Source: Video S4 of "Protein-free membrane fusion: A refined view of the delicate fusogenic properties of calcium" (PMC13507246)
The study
The authors use giant unilamellar vesicles (GUVs), cell-sized artificial lipid vesicles without proteins, to test how calcium, lipid composition and membrane tension affect interactions between membranes. Vesicles are held in microfluidic traps while the outside solution is exchanged.

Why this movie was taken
It belongs to the membrane tension experiments. The GUVs are 20:50:30 POPS:POPC:DOPE, filled with sucrose solution. They are exposed to 5 mM CaCl2, first in an isoosmolar solution (303 mOsm/kg), then in a hypotonic one (257 mOsm/kg) meant to inflate them and raise tension; when the switch falls relative to the movie clock is not stated. Single panel: confocal overlay of Atto488-DOPE (green) and Atto633-DOPE (magenta), membrane dyes marking two separately labelled vesicle populations, with bright-field (grey). The dark-outlined circles are the PDMS posts of the trap, about 37 µm wide. Clock in hh:mm:ss, 0 to about 38 min 45 s over 67 frames. Scale bar 100 µm.

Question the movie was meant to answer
How do clustered, calcium-exposed vesicles of this composition respond over time when the outside solution is hypotonic?

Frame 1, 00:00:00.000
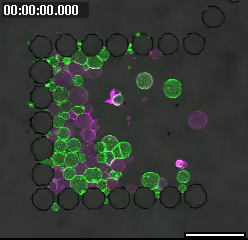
These giant vesicles are protein-free bilayers, so their behaviour comes from lipids, ions and osmotic forces alone. POPS gives the membranes negative charge, which normally keeps them apart. From other work, Ca2+ binds PS headgroups, screens and bridges facing bilayers and strips away water between them, while cone-shaped DOPE favours the bent intermediates of hemifusion, in which outer leaflets merge but contents stay separate. Lowering external osmolarity should drive water in across the sucrose-filled vesicles' membranes. Because bilayers stretch only a few percent, swelling soon raises tension, which could widen hemifused contacts, open fusion pores or rupture membranes.

At this moment the vesicles are packed against the posts at the closed end of the trap, and many still keep separate dye identities. Several are already pressed together: the Atto488-DOPE cluster at the inner edge shares straight, septum-like walls, while isolated vesicles remain round. This suggests adhesion, though crowding by flow could also flatten contacts, and calcium's arrival time is unknown. Both dyes coincide along some contacts, which could simply be two apposed membranes. More telling, one isolated round vesicle carries both around its rim, so some lipid has probably already been exchanged. No bursting or fusion can be judged from a single frame.

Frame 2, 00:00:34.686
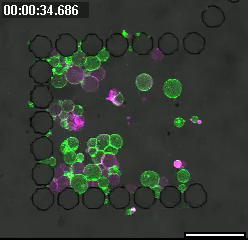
The packed vesicles have come apart within about 35 s into separate, tightly bound clumps, and many intact vesicles are gone. Crumpled Atto633- and Atto488-rich masses now sit among the survivors, so some vesicles probably ruptured and their bilayers collapsed onto neighbours. Calcium-driven adhesion could cause this by spreading contacts at fixed volume and tensing the remaining membrane; osmotic swelling could add to it. Flow probably removed others, since small vesicles have appeared elsewhere in the trap.

The Atto488 group keeps its straight shared walls after shifting and losing neighbours, which favours true adhesion over the crowding considered earlier. More clustered vesicles now carry both dyes around their rims, consistent with hemifusion, though adhering debris could contribute. Two large isolated vesicles stay round and similar in size, so contact seems to matter, but the isolated Atto633 vesicle has vanished for unknown reasons. A hypotonic switch cannot be inferred: the expected swelling would change diameter only slightly.

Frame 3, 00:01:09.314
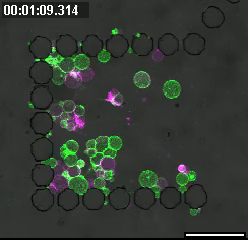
Contact-linked breakdown continues: clustered vesicles are being lost while the two large solitary ones survive. In the upper clump, three Atto633 vesicles have become two, with a bright, crumpled patch carrying both dyes at their junction with the Atto488 vesicles. The missing vesicle probably burst and its bilayer collapsed onto its neighbours, mixing with or lying against their membranes. Smaller Atto488 vesicles beside the corner post have likewise condensed into a compact mass. In the lower clump, a large Atto488 vesicle has disappeared between its neighbours; rupture is likely, though detachment or movement out of focus is possible.

New contacts also form. At the open end, a small Atto488 vesicle now sits against the cluster beside the posts, probably the one that was free in the trap 35 s earlier, so calcium-exposed membranes stick on first encounter without being packed together.

The Atto488 group keeps its straight septa, and no septum clearly disappears to leave a larger merged vesicle, which argues against full fusion here. The two large isolated vesicles remain round without measurable swelling, so spreading calcium-bridged contacts remain a plausible source of tension.

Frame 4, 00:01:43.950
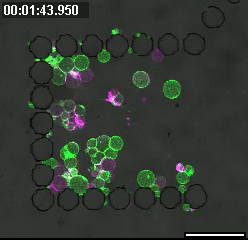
The breakdown has slowed, but another clustered vesicle is lost. In the lower clump, the vesicle with both dyes around its rim, wedged between a small and a large Atto488 vesicle, has gone. A compact dual-dye mass sits in its place, and its neighbours have closed the gap. Rupture is the likeliest cause: the bilayer collapsed onto the adhering vesicles. Full fusion should have enlarged a partner, yet the large Atto488 neighbour is not noticeably bigger. Its mixed rim suggests it had already exchanged lipid, so hemifusion may have preceded rupture, though adhering membrane could also explain the rim.

Elsewhere, the Atto488 group keeps its septa, while its border beside the Atto633 vesicle now includes a brighter, angular dual-dye segment, probably stacked or collapsed membrane. The three-vesicle cluster near the open end has turned without separating, so its adhesion withstands flow or drift. The isolated vesicles show no resolvable swelling, so osmotic tension remains unproven.

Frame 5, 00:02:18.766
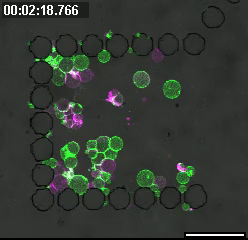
Contact-linked breakdown continues, and the surviving membranes pull into tighter clumps. In the clump beside the closed-end posts, the upper vesicle with a mixed-dye rim has disappeared, and the neighbouring Atto633-rich vesicle has moved into its place, leaving faint membrane at the post gap. A bright dual-dye patch now lies between it and the Atto488 vesicle, probably the lost vesicle's collapsed bilayer. Rupture fits better than full fusion because the Atto633-rich vesicle has not clearly enlarged. Calcium-bridged contacts probably draw the survivors together, although flow could help move them.

In the lower clump, small mixed-dye vesicles beside the large Atto488 vesicle have condensed into a compact dual-dye mass, again consistent with collapse. The Atto488 group keeps its septa, and the isolated vesicles remain round without resolvable swelling. Adhesion therefore does not destroy every contact, perhaps because vesicles differ in excess membrane area; osmotic tension remains unproven.

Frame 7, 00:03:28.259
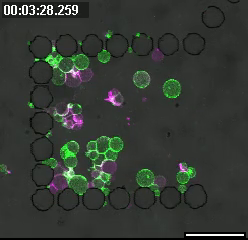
The system has entered a quieter phase: the clumps are holding together, and no large clustered vesicle clearly bursts over these 70 s. The most fragile vesicles have probably already ruptured, leaving survivors whose calcium-bridged contacts are near mechanical balance. The Atto488 group keeps its septa while shifting slightly, and the clump between it and the isolated vesicles' side of the trap changes only by small rearrangements.

The Atto633 vesicle pressed against that group shows a dual-dye contact, yet its free surface remains mostly Atto633. In fluid bilayers, lipids can spread around a vesicle this size within about a minute, so an open hemifused connection should have mixed the outer leaflets. This pair is therefore probably adhering without hemifusing, unless calcium-bound lipids slow exchange at the contact.

A small vesicle left its outer post, showing that flow still acts, but the isolated vesicles do not measurably swell. Nothing yet marks a hypotonic switch.

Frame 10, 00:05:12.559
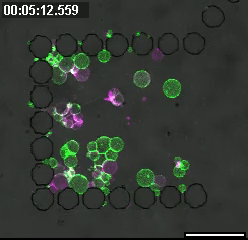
The quieter phase was only a pause, as one more contact-bound vesicle is lost, and this time lipid appears on a neighbour. In the upper clump, the two adjoining Atto633 vesicles persist until at least 4:38, but only one remains at 5:12. It sits closer to the bright dual-dye patch and has not grown, whereas fusion of two such similar vesicles should have widened the product by about a quarter, so one probably ruptured. The Atto488-rich vesicle above the patch roughly doubles its Atto633 signal within these 35 s while its own dye barely changes. The lost bilayer has therefore probably spread over it or merged with its outer leaflet. The lower Atto488 vesicle, freed from its flat contact, rounds up and keeps some Atto633 along that side.

At the open end, the small cluster compacts more gradually: its bright Atto633-rich membrane moves from the edge to the junction between the Atto488 vesicles, as the whole cluster drifts off its post. Calcium-bridged adhesion probably gathers this membrane into the shared contact, although rotation contributes to the change in view.

The Atto488 group retains its septa, and the Atto633 vesicle beside it is so far still mainly Atto633. Isolated vesicles show no resolvable swelling, so this late rupture does not by itself indicate a hypotonic switch.

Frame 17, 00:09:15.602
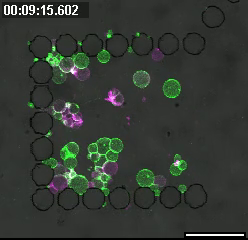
The clumps lose no further large vesicle in these four minutes, but lipid continues to redistribute within them. In the upper clump, the Atto488-rich vesicle above the dual-dye patch gains still more Atto633: its signal reaches about four times the level before the neighbouring rupture by about 8 min, then levels off. Its Atto488 rises far less, so focus alone cannot explain the gain. The Atto633 increases around much of the rim but stays strongest next to the patch, as expected if the collapsed bilayer feeds lipid into this vesicle through a hemifused connection. Membrane merely spreading over its surface could look similar. The Atto633 left on the freed lower vesicle fades meanwhile.

The Atto488 group keeps its straight shared walls, and no septum opens. Its Atto633 neighbour remains mainly Atto633, so that contact exchanges lipid slowly at most. A small Atto488 vesicle stays drawn out into a gap between the closed-end posts, probably by flow or adhering membrane.

Full osmotic equilibration after the switch would require nearly 6% more diameter, although a taut bilayer would probably leak or tear after about 2%. The isolated vesicles hold their diameter to within about 1%, so no osmotic swelling is under way in them.

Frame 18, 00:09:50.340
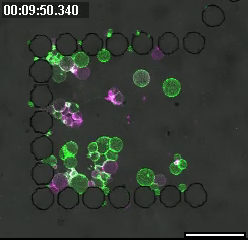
The lower clump loses another contact-bound vesicle within 35 s, after more than four minutes without a large loss. The faint, mixed-rim vesicle wedged between the closed-end post, the large Atto633 vesicle and the Atto488 vesicles is gone, leaving an open space. A small dual-dye remnant hangs from the Atto488 vesicle in the post gap, which has become more angular and reaches slightly deeper into the gap, as if pulled by adhering membrane or no longer held back by its lost partner. Rupture is the likeliest cause, with the lost bilayer recoiling onto its neighbours. Fusion with the large Atto633 vesicle should have widened it by roughly a tenth; it does not clearly enlarge, although so small a gain is hard to exclude.

The Atto488 group keeps its septa, and its Atto633 neighbour stays mainly Atto633 despite a brighter dual-dye contact. Tension may therefore have exceeded the limit only in a weaker vesicle. Osmotic inflow could have contributed, but the isolated vesicles show no resolvable swelling.

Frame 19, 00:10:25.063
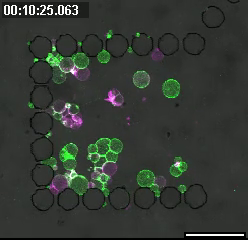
The clumps take up the latest loss without a further rupture: over these 35 s no large vesicle clearly disappears, and no septum opens. In the lower clump, the large Atto633 vesicle and its Atto488 neighbour keep their sizes. The Atto633 vesicle now shows faint Atto488 on the side that faced the lost vesicle, but hardly any on its far side. The ruptured bilayer has therefore probably stayed on it as an adhering patch, anchored by calcium-bridged contacts, and has not merged freely; lipid from a merged leaflet should soon spread around a vesicle this size. The rupture also did not set off a chain of failures.

The Atto488 group remains joined by its septa, with one inner wall now more distinct, though a small focal change could reveal it. Its Atto633 neighbour still has both dyes mainly along the contact, with only a weak Atto488 signal at its free edge. At the open end, the three Atto488 vesicles turn and nestle around their dual-dye junction without merging.

The isolated vesicles stay round and do not measurably enlarge, so nothing here reveals a hypotonic response.

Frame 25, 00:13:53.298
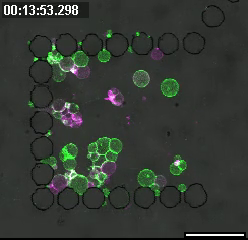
The clumps stay in a mechanically stable, adhered state for most of these three and a half minutes. No large vesicle clearly bursts or merges, and the Atto488 group keeps its outlines and septa. The collapsed dual-dye membrane also stays put, as expected if calcium-bridged contacts anchor it.

The clearest change comes in the last 35 s. Below the Atto488 group, the small vesicles bunch closer together and pull away from the Atto488 membrane lodged in the post gap, while the Atto633 vesicle shifts slightly with them. The tether to the posts probably gave way, letting adhesion compact the cluster, although a flow disturbance could have tugged it loose. Some septa and the open-end cluster also change in sharpness, which a small focal shift could explain.

That Atto633 vesicle is still mainly Atto633, but Atto488 at its free edge, far from the contact, has crept up since the first minutes. An Atto633 vesicle lodged alone on a side post shows no such gain. Lipid is therefore probably leaking slowly across the adhering contact, far more slowly than through a wide-open hemifused connection. The isolated vesicles do not measurably swell, so the late movement alone cannot mark the hypotonic switch.

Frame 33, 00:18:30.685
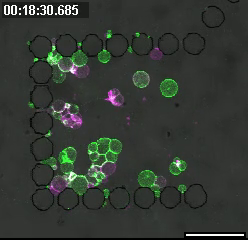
The adhered clumps remain close to mechanical balance: over more than four and a half minutes no large vesicle clearly bursts and no septum opens. The Atto488 group keeps its walls. The Atto633 vesicle against it stays mainly Atto633, with weak Atto488 at its free edge, so any lipid exchange across the contact remains slow.

Movement is local. The small vesicles below that group swing against the large Atto488 vesicle within about 35 s and remain there, while the gap separating them from the membrane lodged between the posts persists. Their detachment at 13:53 was therefore lasting, and adhesion has given them a new partner. In the last minute or so, the neighbouring Atto488 cluster edges toward the dual-dye junction of the lower clump, perhaps drawn by spreading adhesion or pushed by flow.

Neither isolated vesicle swells. The imaged section of the Atto488 one has instead narrowed by about 2% since 10 min while the vesicle drifts toward the closed end. Its interior signal rises at the same time, so it is probably slipping from the focal plane, though slight water loss is possible. Osmotic inflation of these vesicles is therefore not under way.

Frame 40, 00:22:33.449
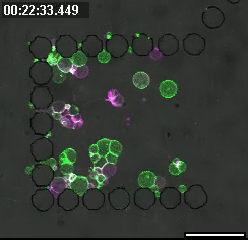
The clumps stay adhered and close to mechanical balance: over four minutes no large vesicle clearly bursts, and the Atto488 group keeps its shared walls. Its Atto633 neighbour is still mostly Atto633, with the weak Atto488 signal persisting at its free edge. The large Atto488 vesicle stays tapered into its post gap, probably held by adhesion or flow.

Two local events stand out. Between 20:15 and 20:49, a small Atto488 aggregate leaves a gap in the side row of posts, while another, or possibly the same one, lodges outside the closed-end posts. Flow probably moved this weakly held membrane while the large clumps, with their more extensive contacts, stayed in place. Within the next 35 s, the crumpled Atto633-rich part of the mixed-dye cluster resolves into a sharp, branched wall between rounded compartments and then stays that way. Its folded membrane has probably turned or been pulled straight, perhaps as tension rises locally, although a focal shift could reveal the same walls.

Small vesicles below the Atto488 group rearrange slightly. The isolated Atto488 vesicle still narrows by about 1% and drifts toward the closed end, so osmotic inflation remains undetected.

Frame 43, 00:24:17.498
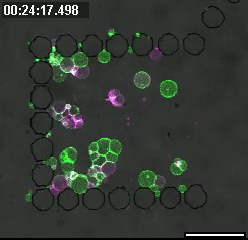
In the last 35 s of this interval, the load pulling membranes into the post gaps seems to ease. The faint tail of the mixed-dye cluster retracts from its gap and a rounded, dim membrane appears beside the post, while the small Atto488 vesicle at the closed-end posts loses much of its taper. The large Atto488 vesicle in the lower clump also draws its pointed end back. The upper clump, the open-end cluster and the isolated mixed-rim vesicle all edge toward the trap's opening, and an outside aggregate moves to the next post.

Such simultaneous changes suggest a drop or brief reversal of flow, perhaps during solution exchange. Thus flow probably contributed more than adhesion to the tapering seen earlier. Osmotic swelling could also round vesicles by raising tension, but isolated vesicles show no resolvable growth.

No large vesicle clearly bursts or fuses. The Atto488 group keeps its septa, and its Atto633 neighbour remains distinct, so adhesion survives this disturbance.

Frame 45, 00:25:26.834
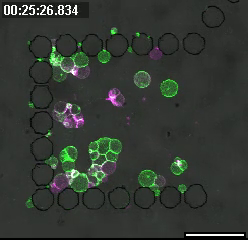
The vesicles are still relaxing from the load that pushed them into the post gaps, and most of the shape change is complete within the first 35 s. In the mixed-dye cluster, the dim membrane beside the post rounds up and draws clear while staying joined to its neighbours. The tail I described earlier was therefore probably part of an intact vesicle deformed toward the gap. In the lower clump, the large Atto488 vesicle loses its remaining point, and the small Atto633-rich vesicle below its larger partner retreats from the gap and rounds.

Such recovery fits weaker flow, with membrane tension restoring compact shapes. Outside aggregates also creep around their posts, supporting a flow change, and the small Atto488 vesicle at the closed-end posts remains slightly tapered. Osmotic swelling could contribute, but the isolated vesicles show no resolvable growth.

The Atto488 group keeps its septa and its Atto633 neighbour stays distinct, with no clear rupture or fusion. Adhesion therefore does not need flow to press the vesicles together.

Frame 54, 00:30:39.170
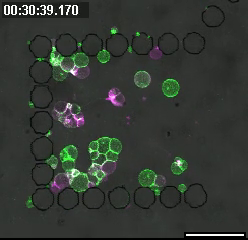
The adhered clumps have returned to mechanical balance: over five minutes no large vesicle clearly bursts or fuses. The Atto488 group keeps its septa. Its Atto633 neighbour stays mainly Atto633, although the share of Atto488 at its free edge is now about twice that of the first minutes, so calcium-bridged contacts still hold while lipid exchanges only slowly.

The relaxation near 24 min lasts. The small Atto488 vesicle at the closed-end posts stays drawn back by about 8 µm from its earlier reach into the gap, keeping only a blunt taper, and the rounded vesicles of the lower clump do not deform again. The isolated Atto488 vesicle moves a few micrometres toward the trap's opening until about 27 min and then stays still, whereas before the disturbance it had crept steadily toward the closed end. Flow through the trap therefore probably fell and stayed lower; a lasting rise in membrane tension could also keep the vesicles round. The open-end cluster turns without separating.

A faint thread runs from the pointed end of the Atto633 pair toward the mixed-dye cluster throughout, probably a membrane tether left by an earlier contact.

Isolated vesicles do not grow by even 1%. If the hypotonic solution has already arrived, these clumps tolerate it; otherwise, this is simply calcium-driven stability.

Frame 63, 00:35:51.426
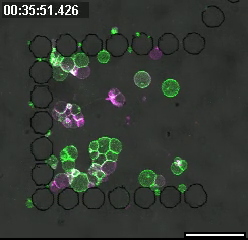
The adhered clumps stay in mechanical balance: over these five minutes no large vesicle bursts or fuses. The Atto488 group keeps every septum, while its Atto633 neighbour continues to take on a faint share of Atto488 at its free edge and loses a little of its own dye, consistent with slow two-way lipid exchange. The faint tether between the Atto633 pair and the mixed-dye cluster also persists, so little force is pulling them apart. Only slight turning of the open-end cluster and subtle changes within the mixed-dye cluster and the small Atto488 vesicle at the closed-end posts are visible, perhaps partly from focus.

With about three minutes left, the hypotonic solution has probably arrived, possibly during the disturbance near 24 minutes, though the frames cannot confirm it. If so, raised tension has not turned these calcium-bridged contacts into visible fusion. Full equilibration would demand about 12% more membrane area on a taut sphere, far beyond the roughly 5% a bilayer tolerates [PMC4197780]. In other giant vesicles, hypotonic stress is relieved by repeated swelling and brief, resealing pores that vent solute [PMC4197780]. These vesicles may have done so between frames, or drawn on excess area; neither is visible here.

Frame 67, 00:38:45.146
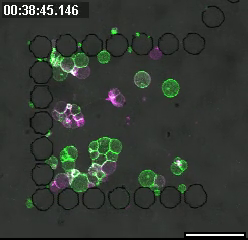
The clumps end the movie at rest: over the last three minutes no large vesicle clearly bursts, fuses or measurably swells. The Atto488 group keeps its septa. Its Atto633 neighbour is still mainly Atto633, but the Atto488 share at its free edge is about two and a half times that of the first minutes, while a solitary Atto633 vesicle on a side post has gained none. Long-lived calcium-bridged contact has therefore probably let lipid cross slowly. The mixed-dye cluster shows only small changes in its inner walls, within what focus could produce.

Across the recording, vesicle loss was concentrated in the first ten minutes and struck mainly clustered vesicles. No second wave followed the disturbance near 24 minutes. That pattern fits calcium-driven contact spreading, which probably broke the vesicles with least spare membrane and left survivors that could bear their contacts. If the hypotonic solution arrived later, the added tension was not enough to open these contacts visibly; excess area or brief, resealing pores may have relieved it. Without a marked switch time or an internal volume dye, leakage and small openings remain possible.

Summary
Ca2+ probably bridges PS headgroups on facing bilayers, so these protein-free vesicles adhere, and spreading contacts can tense membranes that have little spare area. At 0:00 the vesicles were packed against the trap's closed end, some already with straight shared walls. By 0:35 many were gone and the rest had separated into tight clumps, through rupture, flow or both. Further clustered vesicles disappeared by 1:09, 1:44, 2:19, 5:13 and 9:50, mostly beside compact dual-dye membrane. Rupture explains these losses better than fusion, because neighbours did not clearly enlarge. After the 5:13 loss, an adjoining Atto488-rich vesicle gained about four times its earlier Atto633 signal within three minutes.

After 9:50 no large vesicle clearly burst or fused. The Atto488 group kept its septa to 38:45, while its Atto633 neighbour slowly took on Atto488. Around 24 min several membranes rounded and drew back from post gaps and stayed so, probably because flow eased, though a rise in tension could contribute. Solitary vesicles mostly persisted without swelling.

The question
The movie answers this partly. After early losses, clustered vesicles mainly stay adhered, with no clear full fusion. The 2:19, 10:25, 24:17 and 38:45 frames show persistent septa; 0:00 against 2:19 shows the main loss. In a companion movie, matched by text to vesicles with more DOPE, septa vanish and large merged vesicles form, so fusion on that scale should have been visible here. Lipid transfer does occur, quickly beside one rupture and slowly across at least one lasting contact.

Which response belongs to hypotonicity is not answered. The switch is unmarked. The two large isolated vesicles narrow by about 2-4% in section between roughly 10 and 24 min, probably through focus, and then hold their diameter within 1%. Calcium alone could explain the early breakdown. The 24-minute disturbance is a candidate switch, not an established one; in another movie of the study a vesicle parked for over 20 min is swept away at about the same clock time, which hints at a scheduled step. Without a content dye, leakage and brief pores would go unseen.

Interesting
1. *Slow lipid exchange through a lasting contact.* The Atto633 vesicle on the Atto488 group stayed mainly Atto633, yet the Atto488-to-Atto633 ratio at its free edge rose about two and a half times over the movie. A solitary Atto633 vesicle gained none. An open hemifused connection should mix outer leaflets within minutes, so exchange is probably restricted by calcium-bound lipid or rare stalks. Tension can also slow lipid mixing, about sixfold at 0.12 mN/m in other giant vesicles, though little is expected for tightly docked membranes [PMC7615193]. Confidence is moderate, because overlapping out-of-focus membrane could add signal. Photobleaching, outer-leaflet quenching and EGTA could test connectivity and reversibility.

2. *Selective, early vesicle loss, with lipid passed to neighbours.* Losses fell mainly on clustered vesicles within ten minutes, perhaps removing those with least excess area. One lost bilayer's dye spread over a neighbour; another left a local patch. Confidence is moderate for rupture, because flow removed some vesicles, and low for merging rather than draping. Pre-deflated vesicles, a tension probe and faster imaging with a content dye could separate these.

3. *Coordinated, lasting rounding near 24 min.* Several vesicles drew back from the posts together, and the isolated Atto488 vesicle reversed its slow drift and then stopped. A lasting fall in flow probably released them, with osmotic tension a possible contributor. Confidence is moderate for flow and low for osmosis. Tracer beads and a dye in the incoming solution, alongside an isoosmolar exchange control, would distinguish them.

